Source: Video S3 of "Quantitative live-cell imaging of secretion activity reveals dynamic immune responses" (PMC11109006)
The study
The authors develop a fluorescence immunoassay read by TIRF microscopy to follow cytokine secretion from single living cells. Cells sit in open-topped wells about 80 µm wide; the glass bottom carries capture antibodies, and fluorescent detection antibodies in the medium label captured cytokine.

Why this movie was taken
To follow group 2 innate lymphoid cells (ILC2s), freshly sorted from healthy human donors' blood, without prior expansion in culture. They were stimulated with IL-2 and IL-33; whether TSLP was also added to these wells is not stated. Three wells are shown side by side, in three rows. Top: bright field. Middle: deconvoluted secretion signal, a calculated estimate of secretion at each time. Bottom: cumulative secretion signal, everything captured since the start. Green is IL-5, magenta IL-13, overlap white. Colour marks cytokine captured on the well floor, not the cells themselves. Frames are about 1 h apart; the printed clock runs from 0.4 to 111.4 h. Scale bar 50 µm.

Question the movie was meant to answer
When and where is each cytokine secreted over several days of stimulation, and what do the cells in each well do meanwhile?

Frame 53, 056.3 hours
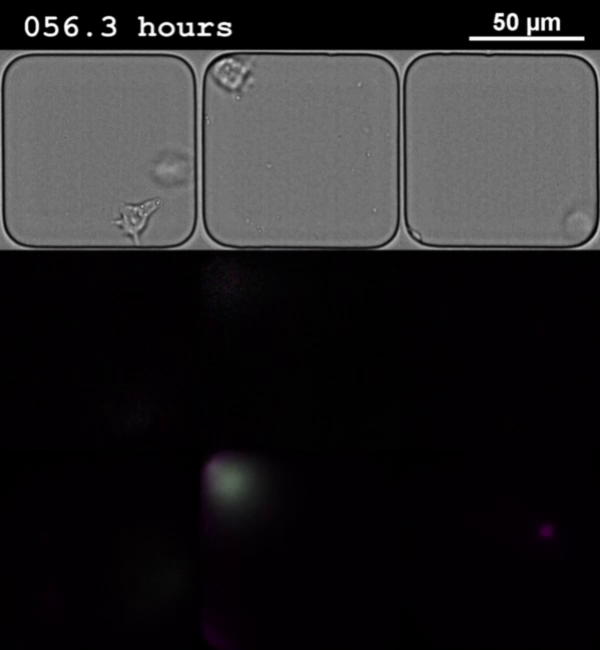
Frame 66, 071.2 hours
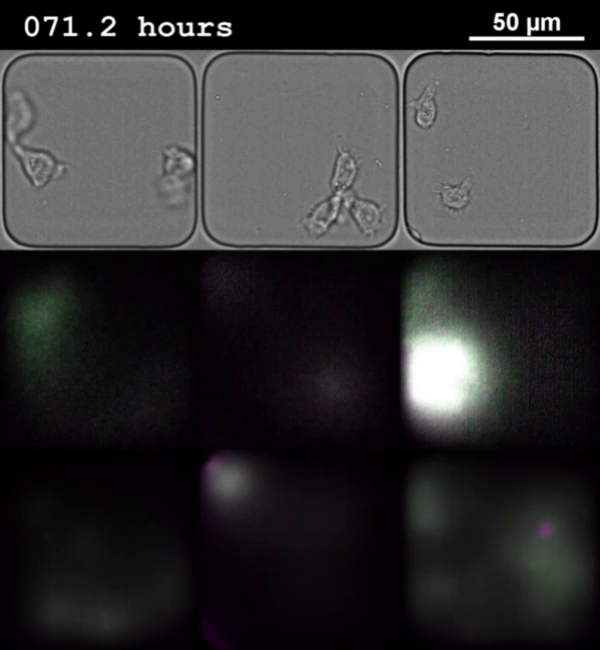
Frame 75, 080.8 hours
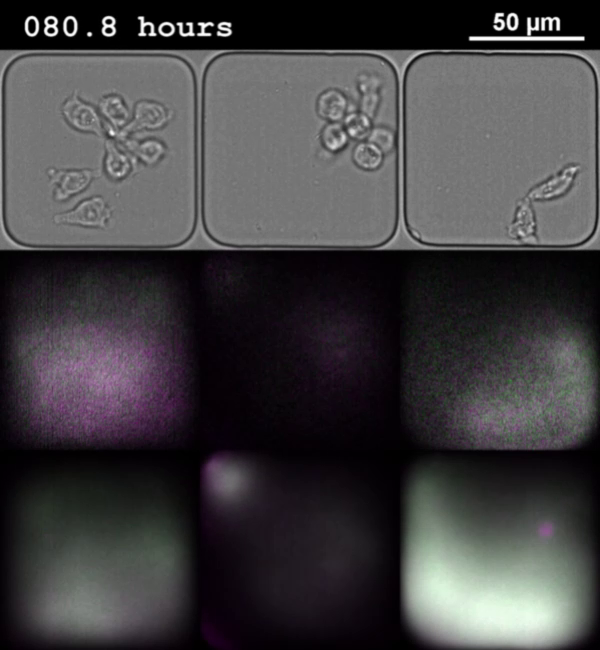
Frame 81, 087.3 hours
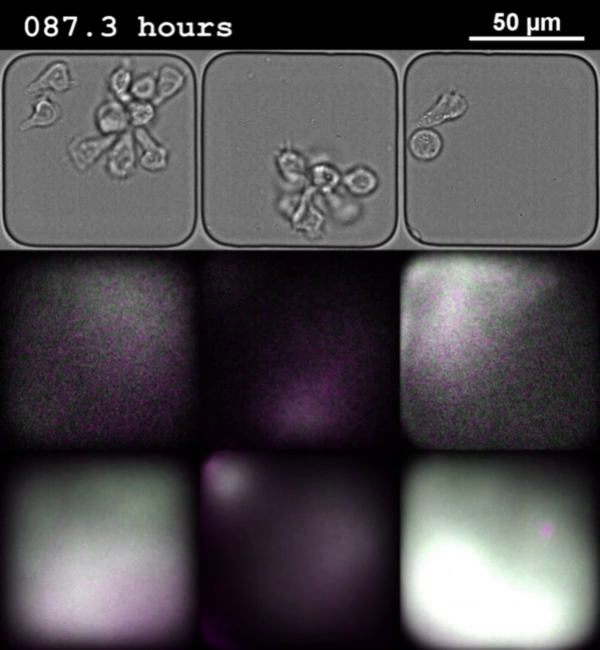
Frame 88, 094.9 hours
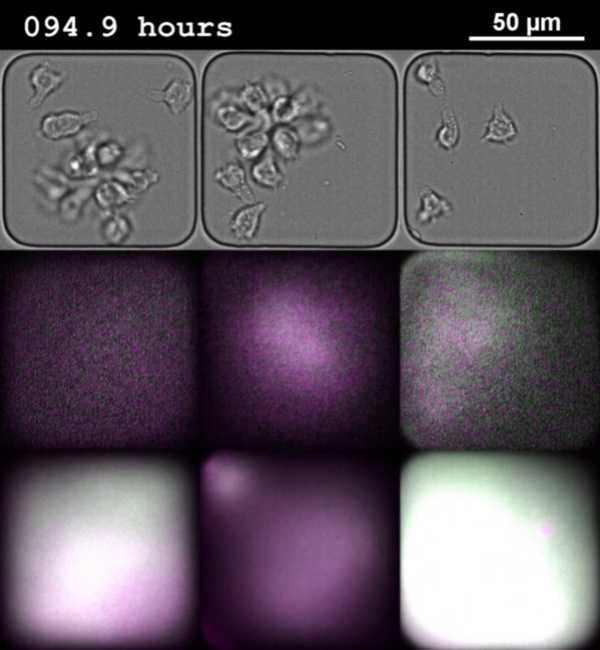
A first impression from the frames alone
Cytokine balance differs with social position: detached cells lean to IL-5, rosette cells lean to IL-13. Seen: at 75.5 h two IL-5-leaning calculated spots match the positions of two detached cells, while the rosette overlies a mixed, less IL-5-rich patch. At 85.2 h mixed foci lie near the detached cells at the upper side and the lone lower-left cell, while the area around the rosette is more IL-13-leaning. The cells are probable relatives in one medium, so founder identity or bulk stimulus cannot easily explain the contrast. Inference: uropod-to-uropod contact changes the IL-5/IL-13 balance, or cells already in an IL-13 state join rosettes more readily. The sample is small, and diffusion blurs the rosette area, where several cells sum.

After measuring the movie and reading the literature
Rosette membership not shown to set cytokine balance
In one well, four of four readings at immune cells outside a rosette were briefly richer in IL-5 than the rosette centre, but over the next ten hours height in the well and time account for the contrast, a second well does not show it, and the paper draws that second well's rosette green where the movie draws it magenta.

The decisive test, following individual ILC2s as they join and leave a rosette, cannot be done here: frames are an hour apart and identities are lost in frame 68. Adhesion was not perturbed. What can be tested is whether floor signal near cells outside a rosette is greener than under it.

For two frames it is. At 75.5 and 76.5 h, 4 of 4 readings beside detached cells exceed the rosette hub and beat random places at the same height (p=0.015 from only two frames). A local IL-5-leaning source is likely.

It does not hold as a rule. In frames 72-81, 15 of 22 readings exceed the hub, but mainly because most lie high in the well, where the ratio is higher. With height included, detachment adds 0.00±0.04, unchanged when unclear cases are dropped. The fit recovers a synthetic 0.15 effect. A residual excess of +0.03 over own-height means (15 of 22) is too small to rely on, and effects below about 0.1 cannot be excluded. Frame 75 shows the gradient with no detached cell at the top; frame 73 breaks the pattern. The 85.2 h picture (4 of 4 above hub) follows the gradient.

The middle well gives the only independent rosette: 0 of 22 detached readings exceed the hub, and 13 of 22 exceed wall-matched cell-free places. Two of two other movies cannot test the claim.

Contact is also a weak cause. Two sisters joined tail to tail reached +0.57 to +0.60 in frames 64-67, stronger than the later detached cells. I first read this as a branch difference; cells at the wall prove IL-5-leaning in 6 of 7 brighter frames too, so the early lean is better described as a property of the well at that time, which later drifts toward IL-13.

Colour labels need caution. The paper's Figure 4A draws the middle well's 84 h rosette green, the movie draws it magenta-leaning. The IL-13 antibody cross-reacts with captured IL-5 and is corrected by calculation, and the authors exclude data after 72 h and warn about accumulated cells. Whether these produce the gradient is untested; one test against earlier deposits was inconclusive.

The paper reports mostly synchronous secretion and reversible aggregation, not a ratio by position. In mouse ILC2s, loss of LFA-1 left both cytokines unchanged and loss of ICAM-1 lowered both.

Conclusion: a two-frame contrast in one well is confirmed; the social-position rule is not supported.

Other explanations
1. Rosette contact shifts the balance, or IL-13 cells join rosettes (reader): about 7%. For: 4 of 4 readings in 70-71. Against: 0.00±0.04 in 72-81; middle well 0 of 22, or 13 of 22 wall-matched; joined pair strongly IL-5-leaning.
2. Branch of the clone: about 10%. For: joined pair above wall cells in 8 of 10 frames (59-68). Against: frames 63 and 68 go the other way, and with the wall sampled at its own peak and offset removed the wall cells are also IL-5-leaning in 6 of the 7 brighter frames (62-68: +0.24, +0.42, +0.35, +0.11, -0.04, +0.41, +0.28). My earlier wall contrast was partly a display-offset effect in dim pixels. Descent of the detached cells from the pair is not tracked.
3. Assay or display gradient as a contributor in 72-81: about 50%, not exclusive of the others. For: bottom lower in the left well, and in the right well from frame 76 on. The IL-13 antibody cross-reacts with captured IL-5 with a slow component (25 h, factor 0.33, corrected by calculation), while Figure S7 gives factor 0.10. Against a deposit-residue mechanism: correlation with earlier IL-5 deposit is weaker than with height in the left well, positive in frames 68 and 73, and changes sign in the right well; the middle-well corner deposit does not decide it.
4. Limited capture or poor access under a rosette: about 20% as a contributor. The authors warn of both; not shown to affect the two colours differently.
5. Noise at 70-71: about 10%.

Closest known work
PMC11109006 (source, opened): nearest. Same cells; reports reversible aggregation and mostly synchronous IL-5/IL-13; no ratio by position.
PMC7662114 (opened, passages): nearest on mechanism. Mouse lung ILC2s: loss of LFA-1 left IL-5+ and IL-13+ frequencies unchanged; loss of ICAM-1 lowered both. Gives no support for a contact-driven change of balance; differs in species, tissue and intracellular staining, no rosettes.
PMC10482971 (opened, passages): two-colour secretion imaging; most mouse ILC2s start both together or IL-13 first; no spatial ratio in the passages read.
PMC6719433 and PMC11176369 (search openings only): stromal ICAM-1 supports ILC2s; SLAM-family receptors affect IL-13.
Left as new: nothing established. No paper in 7 searches reported IL-5/IL-13 balance by rosette membership, but the movie does not establish it either.

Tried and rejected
Branch explanation: lowered after sampling wall cells at their own peak with offset removed; 8 of 10 frames favour it but wall cells are mostly IL-5-leaning too.
Frame offset ±1 h: detached effect -0.02 and -0.01.
Mirror control: detached above mirror by 0.10 (19 of 26) at zero offset, 0.01 (13 of 26) at -1 h, 0.06 (17 of 26) at +1 h; the zero-offset result leans toward the reader.
Earlier IL-5 deposit as sole driver of the gradient: inconsistent.
Middle-well reversal (0 of 22) as biology: rejected, vanishes with wall-distance matching.
Ambiguous attachment: dropping frames 73 and 78 changes nothing.

